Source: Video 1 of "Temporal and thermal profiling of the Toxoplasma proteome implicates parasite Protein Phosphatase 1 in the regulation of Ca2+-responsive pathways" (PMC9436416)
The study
The authors use time-resolved phosphoproteomics and thermal proteome profiling to look for calcium-responsive proteins in the parasite Toxoplasma gondii, and follow up candidates, including the protein phosphatase PP1, by tagging and depletion.

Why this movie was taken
It is part of the live localisation of PP1. The catalytic subunit of PP1 is tagged at its own gene with mNeonGreen (plus a Ty epitope), so the single grey channel reports where PP1 is; calcium is not imaged. Parasites were grown for 24 h inside human foreskin fibroblasts, which are not labelled, and treated with 500 µM zaprinast in Ringer's buffer with 1% serum at 37 °C. Zaprinast inhibits phosphodiesterases, raising cGMP and activating parasite protein kinase G. A companion movie uses a calcium ionophore instead. One panel, widefield or confocal not stated. Methods give one frame every 2 s for 300 s; the printed clock runs from 0.0 to 297.9 s, and the file holds about 82 distinct frames. The exact moment of zaprinast addition on this clock is not stated. Scale bar 10 µm.

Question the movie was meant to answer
Does the distribution of PP1 within the parasites change after zaprinast treatment, and if so where and when?

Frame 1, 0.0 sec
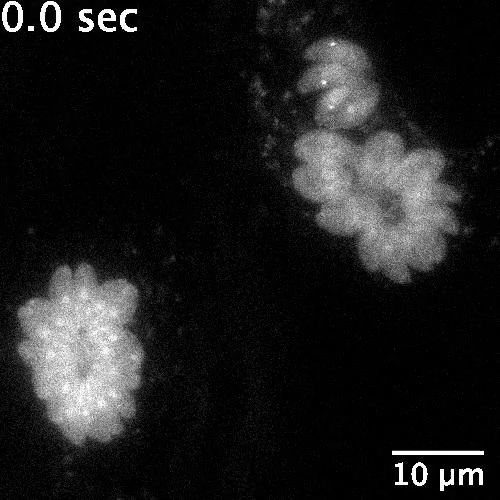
Toxoplasma tachyzoites divide inside a parasitophorous vacuole in the fibroblast, and sister parasites often stay joined at their basal ends through a residual body, so their apical ends face outward as a rosette. The frame shows this intracellular stage: two large clusters of closely packed parasites, the upper possibly more than one vacuole, plus a smaller group of about four beside it. The fibroblasts are unlabelled, so the faint specks outside the clusters are probably host autofluorescence.

Known from other work, zaprinast raises cGMP and activates protein kinase G, which drives calcium release, apical microneme secretion, motility and egress. Kinases start that programme; the movie asks whether PP1, a phosphatase that could oppose or reshape it, relocates as it runs.

For now PP1 is spread through most of each parasite body, consistent with a largely soluble pool, and is sparse in the rosette centres. It also concentrates in small foci, sharpest in the small group and softer in the lower rosette; these may be nuclear or centrosome-associated, but no second marker identifies them. The outward-facing ends show no consistent PP1 cap, and the rosettes are intact. That makes this a working baseline, though zaprinast may already be present.

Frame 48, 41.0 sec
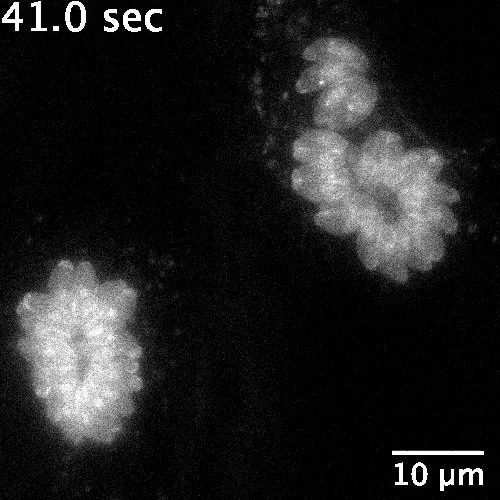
PP1 is beginning to gather at the outward-facing, presumably apical, ends of some parasites. The tips stay unchanged until about 26 to 30 s and start to brighten from about 33 s. By 41 s, small caps or rims mark several parasites in the lower rosette, two in the left lobe of the upper cluster, a few in its right rosette and one in the small group; followed tips stand out a quarter to a half more strongly than at the start. New synthesis and fluorophore maturation would be too slow, so existing PP1 is probably being captured there, perhaps by a binding partner altered by PKG or calcium signalling. Faint PP1 lines also begin to trace margins between packed neighbours, so some may be moving to the parasite periphery as well as the apex.

The enrichment is uneven, and most PP1 remains spread through the cell bodies. Two of the small group's three bright foci dim by 41 s, while the third and many foci in the lower rosette persist. Host specks stay sharp, so a general loss of focus is unlikely, but the fading foci need not have supplied the caps. The rosettes stay intact, so relocation precedes visible escape. All vacuoles brighten and blur slightly between about 11 and 15 s, perhaps as the drug solution arrives; the addition time is unrecorded, so the delay after zaprinast cannot be measured.

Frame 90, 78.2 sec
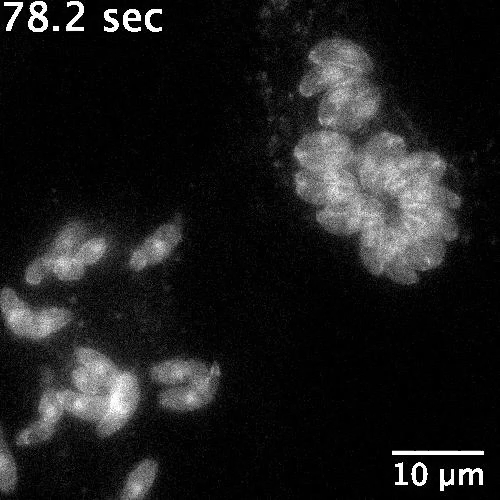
PP1's apical enrichment strengthens, and the lower vacuole then egresses. Among the upper parasites and small group, most followed tips roughly double their contrast by about 56 s and keep much of it to 78 s. Radial PP1 lines sharpen along the margins of packed parasites, and rims outline several lower tips, so PP1 probably also collects at the parasite periphery, perhaps near the membrane; overlap between neighbours could exaggerate the lines. The small group's last bright focus fades by about 60 s, whereas the lower rosette keeps many internal spots.

The lower parasites hold their arrangement until about 60 s. The first pair pulls outward at 67 s, the rosette has broken open by 70.7 s, and by 78.2 s its members are scattered, some curved, several micrometres beyond its old edge. That speed fits actomyosin-driven gliding rather than drift. In other work, a secreted perforin helps permeabilise the vacuole after zaprinast (PMC6294395); membranes are unlabelled here. Apical PP1 precedes this escape, though that does not show it causes it. Once the parasites are moving, PP1 fills their bodies with brighter internal patches, and few tips are distinct; tilt and focus could hide caps.

The upper parasites stay packed despite clear apical PP1, so vacuoles respond asynchronously, perhaps crossing the egress threshold at different times.

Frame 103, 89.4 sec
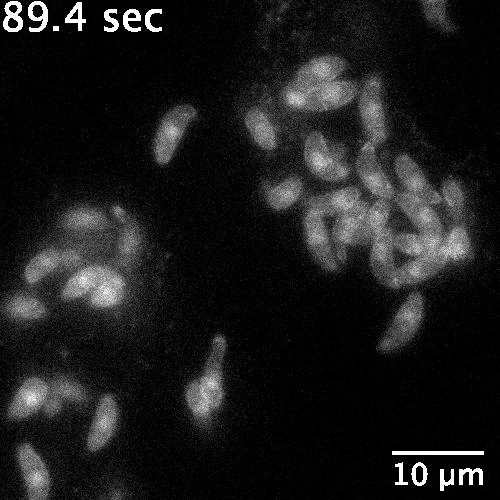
The remaining upper parasites now egress, roughly 15 to 20 s after the lower vacuole opened. They are still packed at 81.9 s, with small PP1 spots at several outer ends. By 85.6 s the left lobe is coming apart and outer ends project from the right rosette, which keeps its radial order a little longer. By 89.4 s most have separated into elongated or curved bodies pointing in many directions, although the small group holds together as a knot. The lobes break up within about 8 s, suggesting that they share a vacuole or a triggering signal, or that rupture of one hastens the next.

One escaped parasite from the lower vacuole, if followed correctly, advances about 12 µm in 11 s, a speed typical of gliding. Beside it, two or three escapees overlap, and one projects a narrow end tipped by a PP1 spot past its neighbour; this is overlap of tilted cells rather than one parasite being squeezed.

Apical PP1 again precedes escape. Free parasites mostly show PP1 throughout the body plus an internal focus; the tip signal may have dispersed or be hidden by tilt.

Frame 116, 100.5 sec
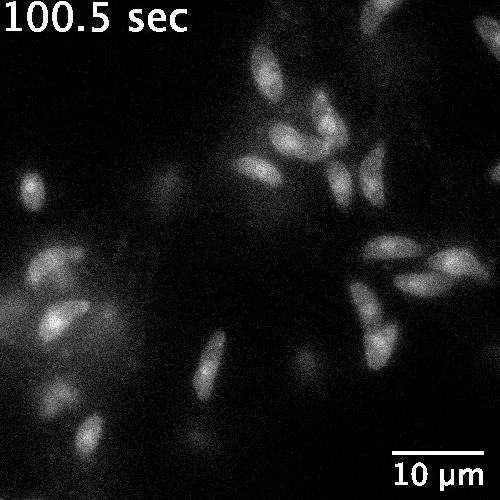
The parasites now finish leaving and disperse, emptying most of the upper vacuoles' former space. This is fastest from 89.4 to 96.8 s, as the crowded right-hand rosette thins to about five parasites that then shift little. The small group's knot stays together until 96.8 s, splays its pointed ends and has separated by 100.5 s. Motility is uneven: one curved parasite barely moves between 93 and 100 s, while others leave the field or blur as they move or tilt out of focus. Among the overlapping escapees, one keeps its narrow end in place while its neighbour slips beneath it and out of focus by 96.8 s. Gliding probably drives the exits, with pauses where grip or motor activity lapses.

PP1 remains throughout the bodies, usually with a brighter mid-body patch. That patch is possibly nuclear: tagged PP1 in fixed tachyzoites lies mainly in the nucleus and also in the cytoplasm (PMC11414933). One body at 93.1 s carries sharp PP1 dots at one end and another has a bright tip at 96.8 s, so some polar PP1 persists after egress, but changing tilt prevents judging whether most of it has dispersed.

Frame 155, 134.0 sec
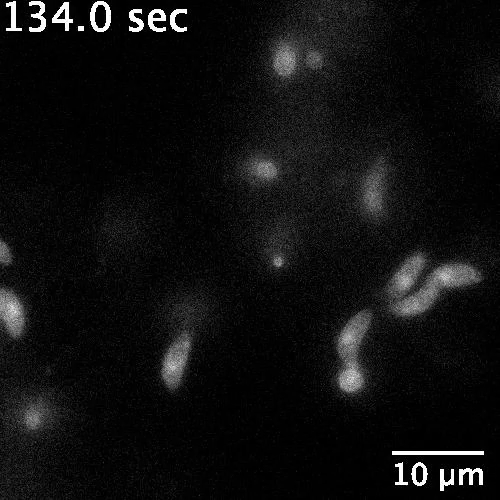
The parasites move from mass exit to uneven dispersal: roughly half leave the field or focal plane while the rest linger outside the vacuoles. One glider appears below the others by 111.7 s and, if it is the same cell at 115.4 s, covers about 9 µm in 3.7 s, then reaches the field edge by about 119 s. A nearby parasite only rocks about its position. In the right-hand trio one member blurs and is lost from the group by 119 s, while a straight parasite comes down from above and takes a place against the remaining two by 122.9 s, so the group exchanges members as well as shifting. Another parasite shows a compact round profile from 111.7 s and stays put as an elongated one comes up beside it. It is probably standing on end, a posture seen when tachyzoites twirl, though spinning cannot be resolved here. Gliding needs adhesins gripping a surface, so uneven attachment could explain these differences under the same drug.

PP1 still fills the bodies, with mid-body patches and no consistent apical cap even in the flat, well-focused parasites, so apical enrichment may have weakened in these cells. However, a sharp spot at the end of one blurred body, at 126.6 and 134 s, could be retained apical PP1, a residual body, or the only in-focus pole of a tilted parasite.

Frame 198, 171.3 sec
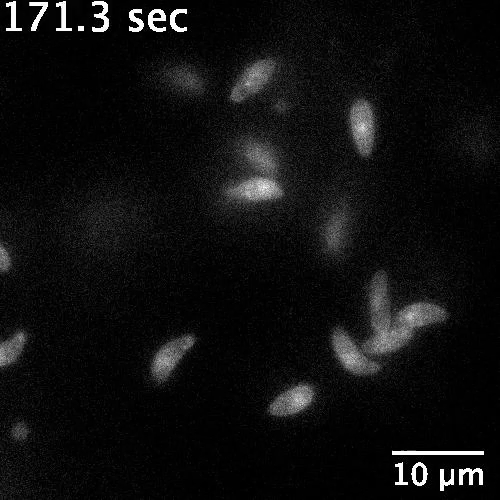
The freed parasites now alternate between standing on end and lying flat, while a few glide. The round one settles into an oval by 152.6 s and lies lengthwise by 163.8 s; another, higher up, tips over between 156 and 164 s. This supports the end-on reading, though twirling still cannot be resolved. Actomyosin force acting on small, changing attachments could produce these switches, but passive settling is also possible.

One glider, if followed correctly, covers about 10 µm from 163.8 to 171.3 s. The right-hand group instead pivots and bends while staying in contact.

The sharp spot at 134 s was probably a pole of a parasite crossing the focal plane, since a disc and then a crescent-shaped body take its place by 145 s. A residual body is thus less likely, and the spot is weak evidence for retained apical PP1. More parasites now lie flat, and PP1 fills them, with mid-body foci but no consistent tip cap. That strengthens the case that apical enrichment has declined, without showing when.

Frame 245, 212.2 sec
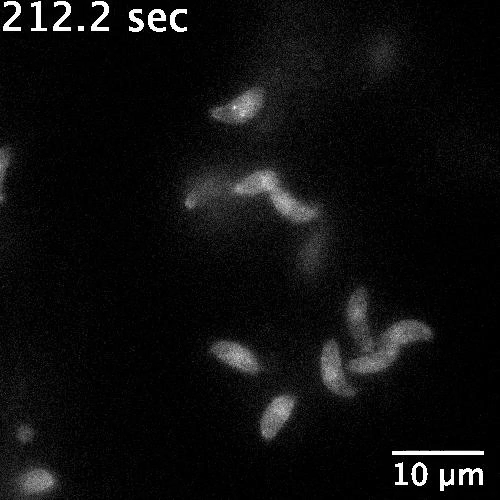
Tachyzoites outside the vacuoles keep alternating between gliding, tilting and pausing. If followed correctly, the curved parasite below the middle pair advances about 6 µm, narrow end first, from 171.3 to 178.7 s, then is gone by 189.9 s. Another arrives by 178.7 s, meets the flat middle parasite by 182.4 s and pivots at that contact by 212.2 s. A third comes into focus beside the right-hand group and moves away from it, about 8 µm from 201 to 208.5 s, again narrow end first, before settling below the middle pair. The group itself barely rearranges. This fits gliding on short-lived adhesions, while parasites held by neighbours or host surface only swing.

Beside the middle pair, one blurred parasite keeps a sharp pole almost in place from 189.9 to 212.2 s, suggesting attachment there. Twirling parasites stand on the posterior end (PMC11631758), so this spot need not be apical PP1.

PP1 still fills flat bodies without a broad cap, yet both gliders carry small PP1 dots at the leading tip, at 182.4 s and more clearly at 201 and 208.5 s. Tachyzoites glide apical end first, so these dots are evidence that some apical PP1 persists after egress. The uppermost parasite, rocking in place, shows one or two sharp internal PP1 puncta in many frames; a paired structure such as duplicated centrosomes could explain them, but they are unidentified.

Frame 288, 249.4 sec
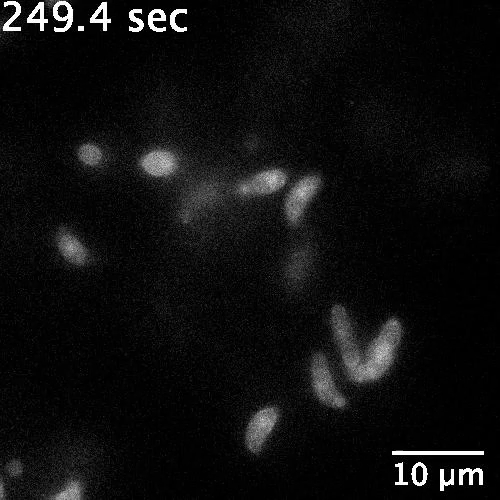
Free tachyzoites keep exchanging between the imaged plane and the space around it, while attached ones mostly swing in place. The uppermost parasite shortens to an oval by 215.9 s and is only blur by 223.4 s, so it probably tilts up or detaches. The one below the middle pair moves about 5 µm between 223.4 and 230.8 s, then blurs by 242 s and is gone. Others enter on the left from 234.6 s, and compact and crescent profiles there change by 249.4 s, as expected if parasites roll or tip, though individuals cannot be followed confidently.

The blurred parasite's sharp pole fades by 234.6 s and reappears at nearly the same site at 242 s, supporting anchorage there. One of the middle pair slips away from its partner by 215.9 s and rests a few micrometres off until 234.6 s. It then shifts about 4 µm and 5 µm in successive 3.7 s steps and lies beside its partner again by 242 s, so a parked parasite can restart quickly. The right-hand group folds into a tighter V, where overlap may hide a fourth parasite.

The flat newcomer at 242 s shows PP1 along its body and brighter mid-body, with neither end capped. In the right-hand group, however, one flat parasite shows a small PP1 dot at its narrow pole from 231 s, so loss of apical PP1 is not uniform.

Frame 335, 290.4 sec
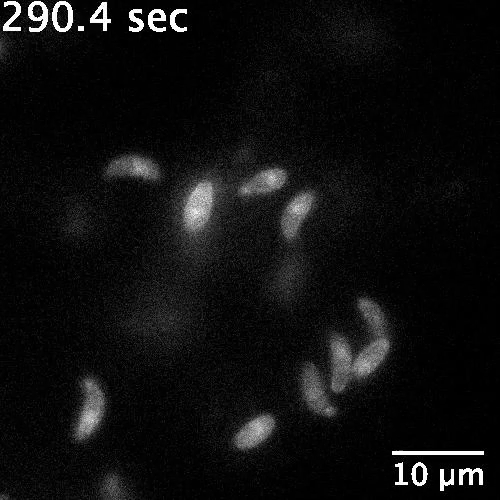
The freed tachyzoites remain motile about 200 s after egress, but most move locally. The exception is a crescent near the lower left, which begins to circle from 283 s. If followed correctly, it moves about 5 µm in each 3.7 s step, narrow end leading, and has turned through more than half a counterclockwise circle by 290.4 s. In the right-hand group, the suspected fourth parasite is now clear: it slides out from the overlap by 256.9 s, then swings and bends with one end near its neighbour. On the left, one parasite tilts out of plane from 260.6 s, showing a blurred body with a sharp pole at 268.1 s, as expected for gripping by one end. The anchored parasite keeps its in-focus pole until 260.6 s; the flat oval now there is probably the same cell lying down, its attachment having spread or slipped. The nearby middle pair hardly moves.

PP1 fills the new oval and the other flat bodies with mid-body foci and no broad caps. However, one middle parasite and one on the right repeatedly carry a small PP1 dot at the narrow pole, away from the brighter part of the body, as at 260.6 and 290.4 s. That is the arrangement expected of apical PP1, so some enrichment probably persists; without a polarity marker, basal PP1 remains possible.

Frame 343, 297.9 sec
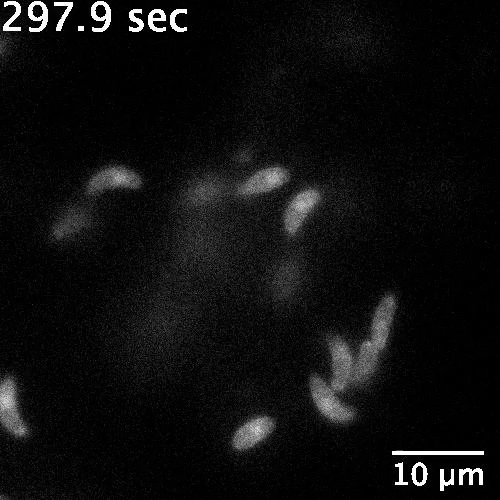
Even at the end of the recording, the parasites' gliding machinery can still drive fast, directed motion. The lower-left crescent, if followed correctly, closes its counterclockwise circle by 294.1 s, returning to within about 1 µm of where it was at 283 s, and starts another turn toward the field edge. It covers about 6 µm and then 7 µm in successive 3.7 s steps, roughly 1.6 to 1.9 µm/s. This fits circular gliding, in which a tachyzoite lying on its side rides its own curvature, counterclockwise on flat surfaces in other work (PMC3906025). Attachment elsewhere is weaker or more local: the flat oval beside the middle pair is only blur by 294.1 s, while the uppermost right-hand parasite straightens and swings around its contact with a neighbour.

The glider supplies a polarity cue. Tachyzoites glide apical end first, so its brighter PP1 patch lies in the trailing half, where the nucleus would be expected, and its leading tip shows at most a faint dot. The polar dots seen on two other parasites at 290.4 s are weak at 297.9 s, but one of those parasites has swung meanwhile, so a single frame does not show loss. Overall, PP1 gathers at presumed apical tips before egress; afterwards broad caps are not seen, and small tip dots remain on only some parasites.

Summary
*Toxoplasma* tachyzoites grow inside a vacuole in the fibroblast until signalling triggers exit. In other work, cGMP activates protein kinase G, which raises calcium and drives microneme secretion and actomyosin gliding; none of these steps is imaged here. At 0 s the parasites are packed in intact rosettes, with PP1 through their bodies and in small foci. PP1 starts to brighten the outward-facing, presumably apical, ends at about 33 s. By 56 s most followed upper tips have roughly doubled in contrast, and PP1 lines trace the margins of packed parasites. The lower vacuole breaks open between 63.3 and 70.7 s. The upper parasites keep small apical spots until 81.9 s, then come apart from 85.6 to 89.4 s and disperse by about 100 s.

From then to 297.9 s, some parasites glide several micrometres in a few seconds, one completing a counterclockwise circle from 283 to 294.1 s, while others tilt, pivot or rest, probably because attachment is uneven. PP1 remains throughout free bodies, usually brighter mid-body, without a broad cap, but small dots mark the tips of some. The intracellular machinery that gathers PP1 at the tips thus acts before visible escape.

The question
Yes, in part. PP1 gathers at presumed apical ends from about 33 s, strongest near 56 s in the upper parasites, and also along parasite margins; the upper vacuoles still hold it at 81.9 s, just before they separate. A large rosette in the companion ionophore movie shows no such rise during its first 100 s, so imaging time alone does not explain it. The change is uneven, and most PP1 stays in the body. After egress broad caps are absent and enrichment has probably declined in most cells, but not all: a parasite gliding narrow end first at 201 to 208.5 s carries PP1 dots at its leading tip. Tilt and focus limit this comparison. The delay after zaprinast cannot be measured, and without an untreated control or apical marker, neither drug dependence nor apical identity is established by this movie.

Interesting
1. The small group's bright PP1 foci fade between about 37 and 60 s, as caps grow, but foci in the lower rosette persist and one free parasite shows sharp paired puncta from about 182 to 212 s. PP1 could leave a nuclear or centrosome-associated site in some cells, but it does not do so generally. Confidence is low, since that group may have tilted. Fast z-stacks with centrin and nuclear markers would test this, and photoconverting the foci would show whether they supply the caps.

2. The lower vacuole opens roughly 15 to 20 s before the upper cluster, although both show tip PP1 by 41 s; the upper lobes then break up within about 8 s. Relocation therefore does not set the moment of exit by itself. Parasites in a vacuole may share a trigger, or one rupture may hasten the next. The timing is clear, the cause unknown. Calcium and vacuole-integrity reporters across many vacuoles would separate these possibilities.

3. Free parasites often show a brighter PP1 patch mid-body, in the trailing half of the circling glider. Tagged PP1 in fixed tachyzoites is mainly nuclear (PMC11414933), so this is probably nuclear PP1, though greater body thickness could add to it. A nuclear marker and unfused mNeonGreen, measured before and after egress, would distinguish them.

